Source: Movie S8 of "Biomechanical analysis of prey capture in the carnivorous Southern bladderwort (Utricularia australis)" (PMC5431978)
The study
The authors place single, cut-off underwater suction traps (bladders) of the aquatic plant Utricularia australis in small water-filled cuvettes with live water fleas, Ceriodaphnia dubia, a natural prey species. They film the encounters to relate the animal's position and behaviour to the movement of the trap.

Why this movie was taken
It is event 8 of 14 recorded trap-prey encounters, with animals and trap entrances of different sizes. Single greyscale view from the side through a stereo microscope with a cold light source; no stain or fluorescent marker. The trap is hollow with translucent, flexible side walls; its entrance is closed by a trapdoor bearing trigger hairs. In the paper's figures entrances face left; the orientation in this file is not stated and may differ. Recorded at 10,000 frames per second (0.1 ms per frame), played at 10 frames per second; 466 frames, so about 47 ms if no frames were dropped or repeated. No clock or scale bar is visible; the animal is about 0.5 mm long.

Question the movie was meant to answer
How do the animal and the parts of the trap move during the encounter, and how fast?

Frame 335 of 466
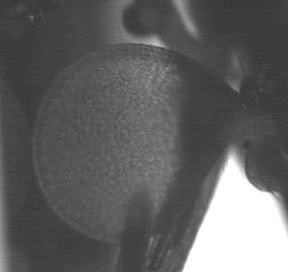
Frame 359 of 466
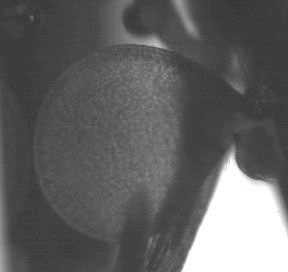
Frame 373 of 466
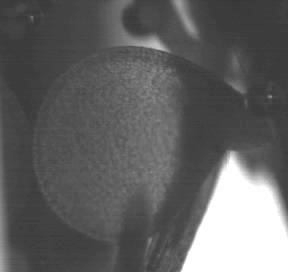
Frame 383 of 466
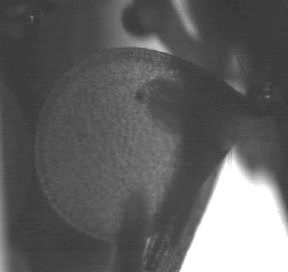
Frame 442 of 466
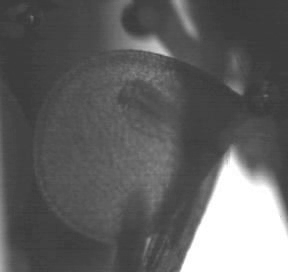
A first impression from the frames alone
The prey moves faster leaving the mouth than entering it, then stops almost at once. Seen (from my notes, scaled to an assumed 0.5 mm body): the head moves at about 250–300 mm/s on entry, averages about 250 mm/s while hidden, then reaches nearly 0.9 m/s on emerging and loses most of that within about 0.3 ms. It brakes while the walls are still moving quickly. Inference: the burst fits release of a plug under a remaining pressure difference. The stop fits a jet that spreads out inside, contact with internal hairs or the far wall, or the tail end being held by the door. Simple loss of suction does not explain it.

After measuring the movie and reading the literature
Tight-fitting prey pops into trap, then brakes
A water flea almost as wide as a bladderwort's mouth squeezes in slowly, shoots forward at about 1 m/s as its tail clears the mouth, and loses most of that speed within 0.3 ms; the source paper already measured and plotted this.

A bladderwort trap stores elastic energy in its drawn-in walls and spends it in milliseconds when the door opens. The first reader saw a water flea enter slowly, leave the mouth fast and stop almost at once. In this one event that is real. Using the scale bar of Fig 2, the head enters at up to 0.26 m/s, averages 0.24 while hidden, reaches 0.93 and then 1.15 m/s on emerging, and is at 0.29 m/s two frames later. The front of the animal's shadow peaks in the same frame. No frames are duplicated.

The cause cannot be tested directly: no pressure, flow or second view was recorded. A tight fit is the likely reason for the slow stage. The animal was 0.31 mm across and the entrance 0.33 mm high, the tightest of 14. Mouth darkness vanishes over frames 376-381 as the head surges, and outline shrinkage, a proxy for wall recoil, rises from 0.11 to 0.43 px/frame. That fits release of a leaky plug.

A test across the other opened movies weakens this as a rule. Faster recoil after clearing occurs in S3, tight, but not in S12 or S11, also tight; it occurs in S13, a loose fit, and not in S4. That is 2 of 4 tight and 1 of 2 loose, counting the main movie. Vibration or whole-trap motion remains possible. Measured prey in S3 and S12 does show high exit speed and then braking, but S3 is already fairly fast while hidden.

The stop is ordinary. Speed first halves while recoil is fastest, so lost suction alone is insufficient; spreading or collision with slower water fits. Recoil is over about 0.4 ms after the peak, so the end of suction probably contributes. The rear wall is too far away and the mouth is already clear, which argues against wall impact there and a held tail. Hairs, side-wall contact and motion in depth are untested.

The source paper already reports the finding. Fig S6 plots this event with a 1.0 m/s peak, about 700 g up and 500 g down. Its text notes blockage in this movie, acceleration in the narrow entrance and braking by a slower fluid body. A burst and fall appear in 14 of 14 published plots, tight and loose, so plugging is not needed for them. What remains is a wall trace for a single movie that does not generalise. The observation is confirmed, ordinary for this system, and published.

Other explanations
1. Loss of suction alone. Recoil is over by about 386, when the head is near 0.1 m/s, so it contributes; but speed halves at 382-383 while recoil is fastest. About 15% as sole cause; narrower than the reader's flat exclusion.
2. Ordinary narrow-entrance jet without plugging: the paper's reading; burst and stop in 14 of 14 events. Explains the burst, less well the long slow stage in S8. About 25%.
3. Contact. The head stops near x=124, far from the rear wall near x=32-35: rear wall excluded. Hairs or side wall in depth untestable. About 10%.
4. Tail held by the door. Mouth already clear at 381 and the body is drawn further in. About 5%.
5. Rotation or motion in depth. Some swing after 384; the paper's contour centroid shows the same burst, but from the same view. About 5%.
6. Wall surge as mounting vibration or overall trap motion. S13 (loose) shows repeated bumps and a two-step recoil; two windows on a moving outline are only a proxy for volume. Not excluded.
7. Tracking or compression artefact. Front measure and published plot agree. Below 3%.

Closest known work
PMC5431978 (source, opened): nearest and sufficient. Same event, peak, braking, blockage and fluid explanation. Left as new: only a wall-recoil trace for this movie, with a surge as the prey clears the mouth; it does not generalise.
PMC4717191 (opened at selected passages): review; fluid to about 1.5 m/s and 600 g before the entrance, prey looping inside. No plugged recoil in those passages.
PMC5608911, PMC3103537 (not opened, abstract openings only): trap diversity; spontaneous firing.

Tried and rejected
Two-step recoil as a general mark of tight fits: tested in six movies and rejected as general. Plug-only origin of the burst: rejected, 14 of 14 plots show it. Automatic post-entry eye track: locked onto the dark band's edge, replaced. A scale of 189 px/mm from a misread bar: corrected to 136. Simple 1-D edge shifts exaggerated a flat wall plateau; the 2-D tracker shows continued slow relaxation, so no complete seal is claimed. S3 step 23-24 (1.65 m/s) is a tracking jump; S3 entry speeds (0.46-0.74 m/s) show its slow stage is less marked than in S8, and its hidden average (27-34) is 0.90 m/s.

